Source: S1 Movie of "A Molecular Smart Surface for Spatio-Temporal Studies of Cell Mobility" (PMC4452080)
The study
The authors make gold-coated glass surfaces whose chemistry can be switched electrically while cells are attached, so that an adhesive RGD peptide can be coupled around patterned cells. They use them to study cell migration and growth.

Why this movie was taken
It is the control without peptide. Swiss albino 3T3 mouse fibroblasts were seeded on microcontact-printed circles, 160 µm in diameter, made of hexadecanethiolate coated with fibronectin. The area between the circles is a mixed monolayer of tetra(ethylene glycol)- and hydroquinone-terminated alkanethiolates (99:1), with no adhesive ligand attached. Live time-lapse in greyscale transmitted light, with no fluorescent marker; a single field with four circles in two rows of two. The caption gives one frame every 5 min for 3 days; the file repeats many frames, so the exact time per file frame is unsure. No clock or scale bar is visible in the frames checked; the circle diameter can serve as a scale.

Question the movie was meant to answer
How do the cells on the circles, including those near the edges, behave over time when no ligand is added to the surrounding surface?

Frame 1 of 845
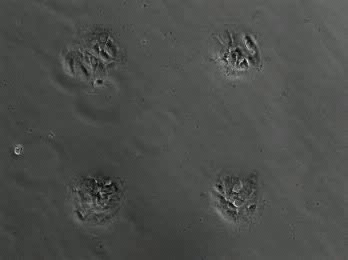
Four small colonies of 3T3 fibroblasts are living on adhesive islands in a surface that gives them almost nothing else to hold. On each island, fibronectin adsorbed to the hexadecanethiolate offers RGD and related sites to the cells' integrins. In fibroblasts generally, bound integrins cluster into focal adhesions coupled to actin, so a cell can spread, pull, and stabilise the lamellipodia it pushes forward. Between islands, the hydrated tetra(ethylene glycol) layer resists protein adsorption, and its sparse hydroquinones carry no peptide here, so a protrusion crossing the edge should find no anchorage and retract. The control asks whether that confinement lasts as cells move, divide and crowd, and as they secrete matrix of their own that might foul the barrier.

At the start the cells are attached and spread but confined: elongated, overlapping bodies pack the two lower islands, while the upper two are filled less evenly and individual spindle or oval cells stand out. Fine processes reach the rim of the upper-right island, probably protrusions or retraction fibres, yet no spread cell occupies the gaps. The rounded, refractile body lying alone between the rows is probably a loose or dying cell that could not adhere there.

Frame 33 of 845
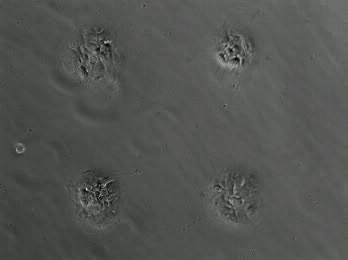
The fibroblasts keep moving and pulling on one another, but their motion is spent inside the islands. The upper-right colony shows this best: its separate oval cell and splayed processes are drawn step by step into a tighter cluster that no longer fills its original footprint. Actomyosin contraction and cell–cell adhesion probably outweigh grip at the rim, where a cell cannot gain new anchorage by stepping outward. In the upper-left colony the spindle cells at one side also shift inward, while the lower colonies rearrange in place, the left one keeping a dense centre within a flatter margin.

Late in the interval, a very thin process with a small tip appears from the lower-left colony, reaching roughly half an island diameter across the glycol surface. No cell body was seen out there beforehand, so it is more likely a probing protrusion than a retraction fibre, although tethered debris is possible. No cell body follows it. The lone body between the rows stays round, consistent with its failing to adhere.

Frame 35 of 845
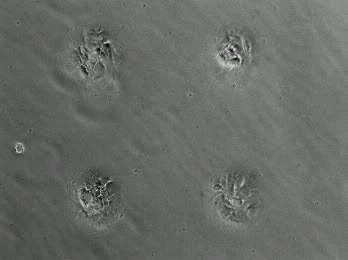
The lower-left colony still holds its long thin process out over the glycol surface, and no cell follows it. The shaft looks fainter because the whole field brightens at this step, so its dimming is not evidence of retraction or snapping; the small tip stays almost exactly where it was. A tip that keeps its place at the end of a straight shaft suggests a weak hold on the surface there, perhaps on a defect or on adsorbed protein, although a tether to debris remains possible. It has not become a foothold for spreading.

Inside that island, cells at the side nearest the lone body reshape, giving a sharper curved border and short processes at the rim, probably from local contraction and renewed protrusion. The upper-right colony remains compact, and the other two change little. The lone body is still rounded and unspread.

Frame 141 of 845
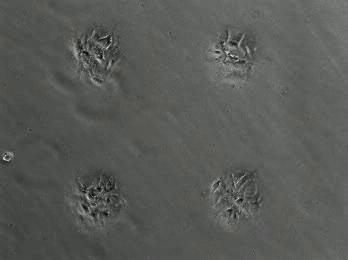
A fibroblast at the lower rim of the lower-right colony divides. It thickens, rounds into a bright-edged oval, then pinches into two bodies side by side, which flatten among their neighbours. Rounding alone can also follow partial loss of adhesion in interphase cells (PMC10165398); the split into two is what marks this as division, and it adds a cell without opening new ground.

The upper-right colony meanwhile relaxes from its tight cluster and spreads again, a flat margin refilling much of the abandoned side. The fibronectin there evidently still supports adhesion, so the compaction was reversible, probably a shift in the balance between contraction and integrin-based traction.

Rim cells keep testing the glycol surface without settling on it. The lower-left colony's long strand swings toward the upper side, shortens and disappears, consistent with a weak tip hold that finally yields. Briefer processes follow from that colony and from the outer side of the upper-left one. Two dark cells in the lower-left island turn oval without a visible pair of daughters. The lone body shifts about a fifth of an island diameter away, probably drifting, as it never spreads.

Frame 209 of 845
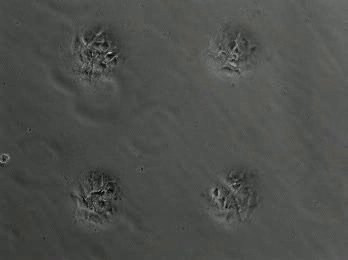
The fibroblasts keep probing beyond their islands, but the peptide-free surface still gives them no lasting hold. A spindle-shaped cell in the lower-right colony pushes well past the rim and soon withdraws, and the upper-right colony briefly extends thin processes before filling its footprint more evenly.

The lower-left colony sends out a long, curved process toward the gap between the rows. It then thins to a faint strand ending in a small body, and finally only that body remains visible. Because the process appears first, this episode favours a protrusion that leaves its tip or a membrane fragment behind over a tether to existing debris, though captured debris is possible. Weak anchorage under actomyosin tension could explain this.

In the upper-left colony, the tapered end draws back to a blunt border. A cell at the side facing the upper-right colony rounds into a large bright-edged body with a dark bar across its middle, then parts into two dark bodies that move away from each other and flatten. This is probably a division, the bar perhaps being aligned chromosomes, although crowding hides the furrow itself. The lone body drifts farther away, still unspread.

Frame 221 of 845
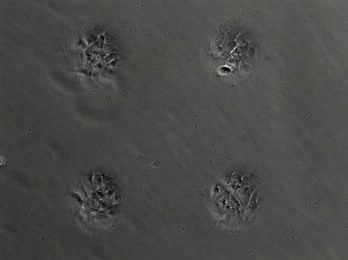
A fibroblast at the lower rim of the upper-right colony gives up its flat shape while staying beside its neighbours. It first thickens into a dark ellipse, then quickly gains a bright refractile edge, and its long axis shortens towards a rounder form. In adherent cells, mitotic entry dismantles integrin-containing focal adhesions (PMC9106588) while cortical actomyosin tension rounds the cell, so division is a good candidate. Interphase cells that partly lose adhesion round in a similar way (PMC10165398), and no division furrow or daughter pair is visible yet.

The lower-left colony rearranges inside its island: elongated cells stand out radially along its upper side, and one side cell becomes a tapered wedge without advancing outward. This probably reflects traction between the rim and the crowded centre.

The small body left between the rows moves farther from that colony, trailing a faint strand, so if it is a shed tip it is not firmly anchored at this stage. The lone rounded body hardly moves and stays at the edge of the field, still unspread.

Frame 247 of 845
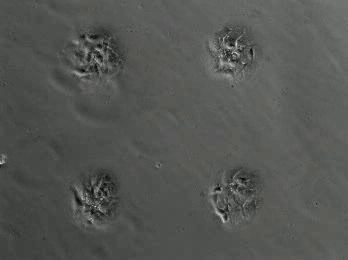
Two rim fibroblasts divide. The rounded cell at the lower rim of the upper-right colony pinches into two small rounded bodies side by side, which then flatten until they can no longer be told apart from their neighbours. In dividing fibroblasts generally, an actomyosin ring splits the cell, and the daughters rebuild integrin adhesions as cortical tension falls. A short process crosses the rim as they respread, then withdraws, so division adds cells without opening new territory.

In the lower-right colony, a second rim cell rounds up, narrows at its waist and becomes two joined lobes. Both flatten along the border into one bent, bright-edged band, so the daughters respread along the fibronectin edge and not across it. In the lower-left colony a cell near the rim also rounds briefly and gives way to two dark oval bodies, a probable third division.

The upper-left colony broadens to one side, refilling its footprint. The lower-left colony's side cell lengthens along the rim, and a faint strand appears there only briefly. The small body between the rows has stopped drifting.

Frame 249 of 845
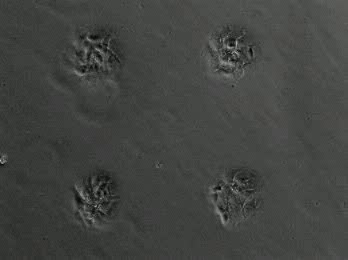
The colonies make only small internal adjustments, and no cell gains ground on the glycol surface. In the upper half of the upper-right colony, a compact dark cell keeps a bright edge between curved processes. It may be contracting or lying under its neighbours; it shows no furrow or daughters, so mitosis is only a possibility.

In the lower-left colony, cells near the lower rim line up as longer streaks running from the crowded centre towards the border. They probably stretch between adhesions at the fibronectin edge and their neighbours. In the lower-right colony, the freshly divided daughters keep their place as a bent band along the rim, continuing to respread where the fibronectin is.

The whole field dims, so fainter colony margins are not evidence of retraction. The lone body stays rounded, and the small body between the rows barely moves.

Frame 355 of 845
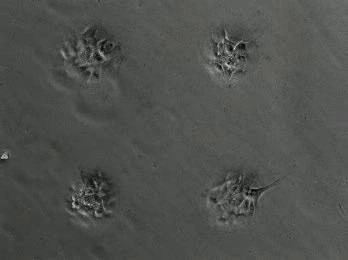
The colonies gain cells while one fibroblast makes the strongest bid yet to leave. In the lower-right colony, a rounded cell low in the island pinches into two stacked bodies; in the upper-right colony, a cell at the outer upper rim rounds, narrows at its waist and splits into two. All these daughters flatten inside their islands.

A lower-right process first projects over the glycol surface, shortens to a blunt stub, then extends again from a neighbouring stretch of rim as a taper reaching about 0.6 of an island diameter, roughly 100 µm, beyond the border. Its broad triangular base stays at the rim, and the straight shaft suggests actomyosin tension between the island and a weak hold at the tip, perhaps on cell-secreted matrix or a surface defect. Whether one cell made both attempts is unclear.

A cell at the lower rim of the upper-left colony rounds, becomes pinched and shrinks back among its neighbours, a division candidate. A lower-left rim cell stays round for much of the late interval and ends with a notched outline. The upper-right colony then tightens into dark bodies joined by concave, taut-looking edges. The small shed body stays where it stopped, growing fainter.

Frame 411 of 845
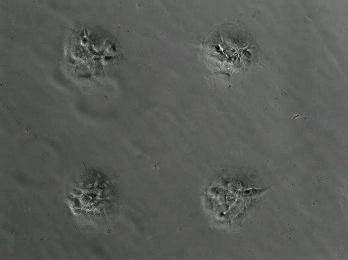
The lower-right colony's bid to leave fails, but a second one starts along the same line. Its long taper is gone early and the border rounds off for a while. A very faint straight strand then becomes visible in the same direction, and late in the interval a dark, broad-based process extends along it. A retraction fibre left by the first attempt may have served as the path, or a new fine protrusion found the same local patch of secreted matrix or surface defect; a persistently polarised rim cell is a third possibility. The cell body still remains at the rim.

In the lower-left colony, the notched round cell gives way to two small bodies and then to a broad dark wedge, probably daughters respreading. In the upper-right colony, the dark bodies draw into a crossways core with flatter margins, and a thin process reaches past one side, suggesting central contraction with grip kept at the edge. In the upper-left colony, cells along the lower rim form a taut, slightly concave border, probably actomyosin tension between adhesions, which then softens.

The lone rounded body leaves view without ever having spread. A small elongated body drifts across the gap, so it is unattached.

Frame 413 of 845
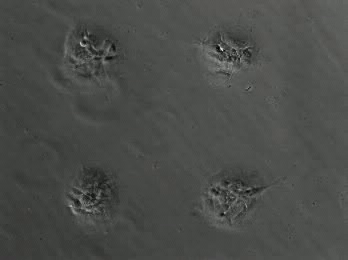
The lower-right colony's second attempt to leave holds its position: the straight, broad-based taper continues into fine strands ending about 0.6 of an island diameter beyond the border, no farther than the first attempt reached. The base stays on the island, so this is again a reach without migration of the cell body. The straight shaft suggests tension between fibronectin-bound adhesions at the base and a weak, perhaps temporary hold at the tip.

Within that colony, cells near the lower rim show slanting outlines, probably from stretching between neighbours and the edge. In the upper-left colony, a small, dark-centred round body becomes bright and refractile; mitotic rounding, contraction or death could explain this, and no daughters are visible.

The drifting elongated body is gone from its earlier place, and a similar one lies just below the upper-right colony. If they are the same, it remains unattached. The other colonies hold their footprints.

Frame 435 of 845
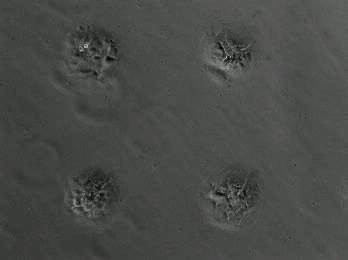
The lower-right colony's second reach fails abruptly: the long taper is gone within the first few frames, leaving a dark, compact body at the rim that then blends into a smooth border. This fits loss of a weak tip hold followed by recoil under actomyosin tension, so returning to the same spot did not secure better anchorage. A cell on the opposite side later thickens and forms a short point, without leaving.

In the upper-left colony, the refractile cell stays round through most of the interval, then becomes lopsided and gives way to two smaller bright bodies side by side. Division is now the leading explanation, but apoptotic fragmentation remains possible until the bodies flatten as daughters.

The upper-right colony draws its core tighter and loses its sideways process, while a broad, tapered cell margin becomes clearer along the lower rim, probably stretched between edge adhesions. A fine process briefly crosses the lower-left colony's rim. A small elongated body, probably the same drifting one, crosses the gap rapidly and disappears, so it is unattached.

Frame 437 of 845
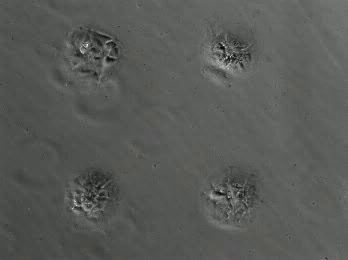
The upper-left colony changes most, its fibroblasts pulling taut inside the island rather than leaving it. A cell at the upper border, on the side facing the upper-right colony, draws into a dark wedge with a nearly straight bright edge, and neighbouring cells there have angular outlines meeting at bright borders. Actomyosin tension between rim adhesions probably draws these edges straight. The whole field brightens at the same step, so some of these edges may have been present but hidden.

In the same colony, the two small bright bodies remain side by side, each with its own rim, and look slightly larger. This is what daughters would do as they begin to flatten, but they have not clearly respread, so division is likely rather than proven, and apoptosis is still possible.

The upper-right colony keeps its tight core and tapered lower margin, and the lower colonies hold their footprints. No cell advances onto the glycol surface.

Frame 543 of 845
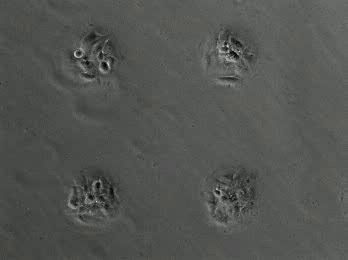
The fibroblasts divide repeatedly inside their islands. In the upper-left colony, the earlier bright pair flattens into its neighbours, as daughters would. The wedge-shaped cell at the upper border then rounds and splits into two rimmed bodies that also flatten, and a thin cell along the lower rim rounds, lengthens and splits into two small bodies that settle back along that edge. A lower-right rim cell follows the same course, one bright sphere becoming two adjoining rings. The split and recovery make these divisions more convincing than rounding alone.

A fourth upper-left cell, at the outer rim, rounds and remains a bright sphere far longer than the others. Slow mitosis, lost adhesion or early death could explain it. A large teardrop-shaped cell opposite it stays dark without dividing.

In the upper-right colony, a rim cell sharpens into a compact spindle and shifts around the border to the island's lowest point, staying tangential to it. In other work, 3T3 cells on larger printed circles also lie along the circumference (PMC8478414); protrusions probably find fibronectin only along the edge. The lower-left colony holds a thin process toward the gap between the rows, then loses it. No cell body settles outside.

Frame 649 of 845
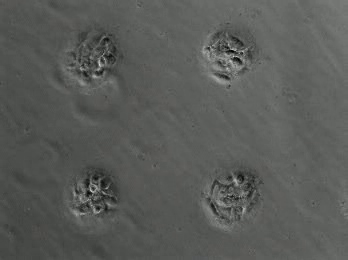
The upper-left colony's long-rounded outer cell finally ends its sphere phase. It loses its smooth outline, becomes two linked bright-rimmed bodies, then one irregular, pointed mass that flattens as that side refills. The two bodies and the recovery favour a late division over death, although the daughters cannot be followed once they flatten. A lower-left rim cell also rounds very briefly early on and gives way to small irregular bodies, a weaker division candidate.

The fibroblasts still cycle between contraction and spreading, and more cells align along the boundary. The upper-right colony's rim spindle shortens into a wedge, then lengthens again along the border, slightly back from the lowest point. It probably lost and rebuilt adhesions there, so its travel around the rim is not steadily one-way. The tight core above it then spreads into a fuller, rounder colony.

The lower-right colony draws in to concave sides, refills, and ends with long cells following the rim around a flatter centre; a rounded cell near its upper rim is only a division candidate. The lower-left colony loses its flat lower margin and packs into a compact cluster, probably by contraction. No cell body settles outside.

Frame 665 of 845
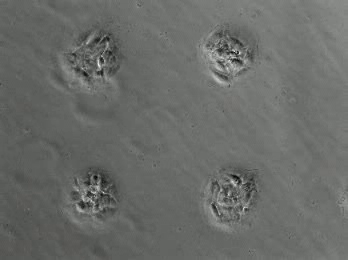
The fibroblasts keep exchanging rounded, contracted shapes for stretched ones, with the islands still setting their limits. In the upper-left colony, the knobbly bodies flatten and lengthen, and a nearly straight edge forms between the outer side and the upper rim. This probably reflects renewed spreading followed by actomyosin tension between fibronectin-bound adhesions. A fine process crosses its upper rim midway and is soon lost, so it gains no lasting hold.

In the lower-right colony, the rounded cell near the upper rim becomes a dark, slanting wedge without a visible daughter pair, which favours respreading over a completed division. A thin, straight process later projects near the upper corner, almost tangential to the island, but no cell body follows.

The upper-right rim spindle persists, and another long cell edge becomes clear across the lowest point, strengthening the case for boundary-guided alignment. The lower-left colony stays compact: its central ring-like cell blurs while a cell near the upper rim looks rounder, a candidate for mitosis or simply for crowding.

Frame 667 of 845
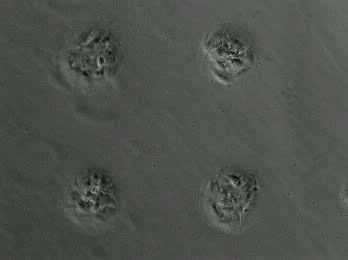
The fibroblasts make only local changes inside their islands, and no cell body enters the glycol surface. In the lower-right colony, a fine, straight strand now runs from a cell near the lower side across the flat margin toward the rim. It is probably a thin process or retraction fibre held taut between that cell and an adhesion near the fibronectin edge, though a newly sharpened border between two cells could look the same. The tangential process near that colony's upper corner is no longer clear, in keeping with the short life of earlier reaches.

In the upper-right colony, fine bright edges now fan from the core toward one side, probably cell borders or processes under tension, while the rim-aligned cells below stay in place. The lower-left colony remains compact, and its rounded cell shows no furrow or daughters, so mitosis gains no support. The whole field dims, so the softer edges there and in the upper-left colony do not establish relaxation.

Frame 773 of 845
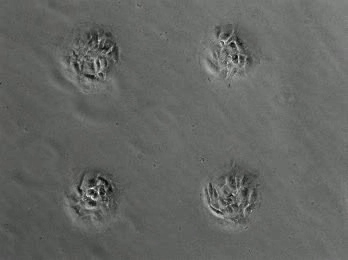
The fibroblasts continue to contract and respread without colonising the glycol surface. The upper-right colony first fills out, then draws much of its mass into a narrow chain of dark bodies joined by bright, angular edges, leaving one side flat and sparsely covered. Actomyosin tension probably drives this. A long cell still hugs the rim below that side, but the earlier spindle's identity is uncertain after these shape changes.

The lower-right colony's tangential process is distinct again early, then disappears; its internal strand is also lost. The colony draws in briefly, refills its circle, and ends with cells following one rim and fanning upward, consistent with crowded spreading guided by the fibronectin edge. One small rim cell there rounds and flattens again without dividing.

In the upper-left colony, a cell near the upper rim on the side facing its neighbour rounds into a small bright ring, then breaks into an irregular patch and is lost among flat cells; division or temporary detachment could explain it. That colony spreads more evenly and sends spikes toward its neighbour, but these soon withdraw. In the lower-left colony, several bright-rimmed rounded bodies cluster beside a long curved cell. Their persistence suggests crowding and overlap more than mitosis; no furrow is resolved.

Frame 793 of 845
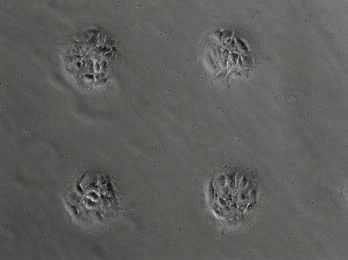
The upper-right colony reverses part of its contraction. Its narrow chain of dark bodies broadens gradually into a rounder mass, with elongated cells following the rim on the side away from its neighbour and long, faint cell borders across the flat side. Along the lower rim, cells end in pointed processes joined by concave edges, probably because actomyosin pulls the free edge inward between adhesions still held on fibronectin. One process points to a small dark speck that has marked that border from the start, so the speck itself is not part of the cell.

In the lower-left colony, the cluster of rounded bodies simplifies to two adjoining dark bodies that come to share one bright outline crossed by a curved border, while their neighbours become flatter or more angular. Both were already there and only move closer, so overlap or crowding fits better than a division under way. The lower-right colony's long rim cells shorten into a more even, crowded disc, and a fine process emerges below it late on.

The upper-left colony keeps a flat centre framed by taut borders, while its side facing the upper-right colony becomes notched, suggesting local contraction. No cell body moves onto the glycol surface.

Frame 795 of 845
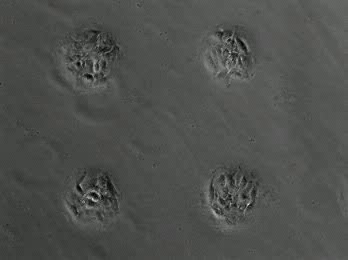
The fibroblasts hold almost the same arrangement over this short step, and none moves its body onto the glycol surface. In the upper-right colony, the pointed process at the lowest part of the rim stays in place, though its outline is blunter, and the concave edges beside it persist. This fits cells still pulling between adhesions at the fibronectin boundary, with no new grip beyond it.

The lower-left colony's central bright outline keeps its curved internal border unchanged, as expected for two overlapping or pressed-together cells and not for an advancing furrow. In the lower-right colony, a short bright edge sharpens near the rim on the side away from its neighbour, perhaps a cell border under tension, while the fine process below the colony is no longer clear and may have retracted. The upper-left colony's straight internal borders look softer, but the whole field dims at this step, so neither these softer borders nor the lost process proves relaxation or withdrawal.

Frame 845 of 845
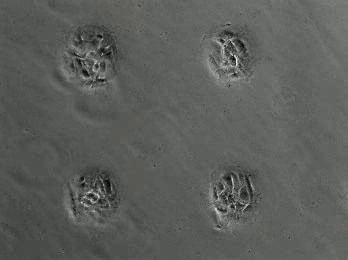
The fibroblasts end the recording still confined, remodelling inside their islands without colonising the glycol surface. In the upper-right colony, the upper spike withdraws and a cell margin briefly arcs along that rim. The lowest pointed process shortens away from the fixed dark speck it had pointed to, while a nearby cell rounds and then flattens without resolvable daughters. Bright, angular borders then sharpen through the core, probably under actomyosin tension.

The lower-left colony sends a process past its lower rim on the side facing its neighbour; its end fans into fine branches, finds no lasting hold and is withdrawn. A long cell edge there now follows the outer rim, and the two central bright-edged bodies stay side by side, which fits overlap better than division. The lower-right colony briefly extends a fine process and loses it; its cells lengthen into nearly parallel columns with straight borders along the sides. The upper-left colony's late spike also fails.

Over the sampled record, division, crowding and any secreted matrix never visibly opened the barrier to a cell body, so the peptide-free surface appears to have kept restricting stable adhesion rather than motility itself.

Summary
The 3T3 fibroblasts live on fibronectin islands, where integrin adhesions presumably let actin protrusions gain traction, and the ethylene glycol surface around them gives little hold. Frame numbers are the safest clock; at the caption's 5 min per frame the 845 frames would span about 70 h, but repeated frames would make that uncertain.

The cells stayed active throughout. The upper-right colony compacted by frame 33, respread by 141, tightened again by 411, filled out by 649, and narrowed by 773 before partly refilling. Actomyosin tension competing with rim adhesion probably drives these cycles.

Division was frequent. At least nine rounded cells split into two bodies that then flattened, near frames 117, 227, 241, 318, 334, 433, 461, 479 and 504, across three of the colonies; events near 200, 229, 355 and 559 are less certain. All the daughters that could be followed settled on their islands.

Rim cells kept sending out processes. The lower-right colony's strongest reaches, around frames 355 and 413, ended at about the same place and were both withdrawn. Later, cells often lay along the rims (543–667), and long columns formed in the lower-right colony by 845. All four colonies ended near their original footprints.

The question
Without added ligand, cells on the circles keep moving, contracting, respreading and dividing, but none visibly settles outside. Edge cells extend processes that later disappear, or turn along the rim. Frames 1, 221, 665 and 845 show persistent confinement; frames 355 and 413 show the farthest clear reaches of a rim cell, about 0.6 of an island diameter with the base still on the island, and frames 361 and 435 their loss.

The comparison supports this. Here the textured part of the sampled gaps stayed at about 2–5% throughout. In the companion movie with linear RGD coupled to the surface, it rose from about 6% to 24% by file frame 101 and about 50% by frame 501 as cells spread off the circles.

The movie answers clearly what these four colonies do over the recorded period. It answers only partly why: it does not show adhesions, secreted matrix or surface chemistry. Brief excursions, or very thin flat protrusions, could be missed.

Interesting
1. The second lower-right reach (about 401–413) extended along a faint strand in line with the first (341–359). The cell may have reused a retraction fibre, or a local patch of matrix or surface defect may have offered weak hold twice. The repetition is fairly certain, its cause unknown. Track labelled cells, stain deposited fibronectin, and image paxillin at the tips.

2. Long cells aligned with the boundary, including a spindle at the upper-right rim (543–667), suggest that the adhesive edge orients cells. 3T3 cells on larger printed circles also align along the circumference (PMC8478414), and cells on printed lines align by avoiding adhesions on non-adhesive gaps (PMC7357833). I am moderately confident, although cell identity was sometimes lost and crowding could contribute. Vary circle size and cell density, image actin, and inhibit myosin II.

3. Colonies repeatedly compacted and refilled, which could reflect coordinated tension. The shape changes are clear; coordination is a guess, since patterned 3T3 cells in other work lacked clear cell–cell junctions (PMC8478414) and independent movements could sum to the same result. Combine traction-force imaging on similarly patterned soft gels with cadherin blocking and low-dose blebbistatin.

4. Cell number should have risen with these divisions, yet the barrier held. One upper-left cell stayed round for about 40 frames (511–553) before it broke into two, against roughly 10–25 for several others. Whether crowding or weak adhesion delays mitosis cannot be told from one cell; a chromatin label and counts per island would test it.

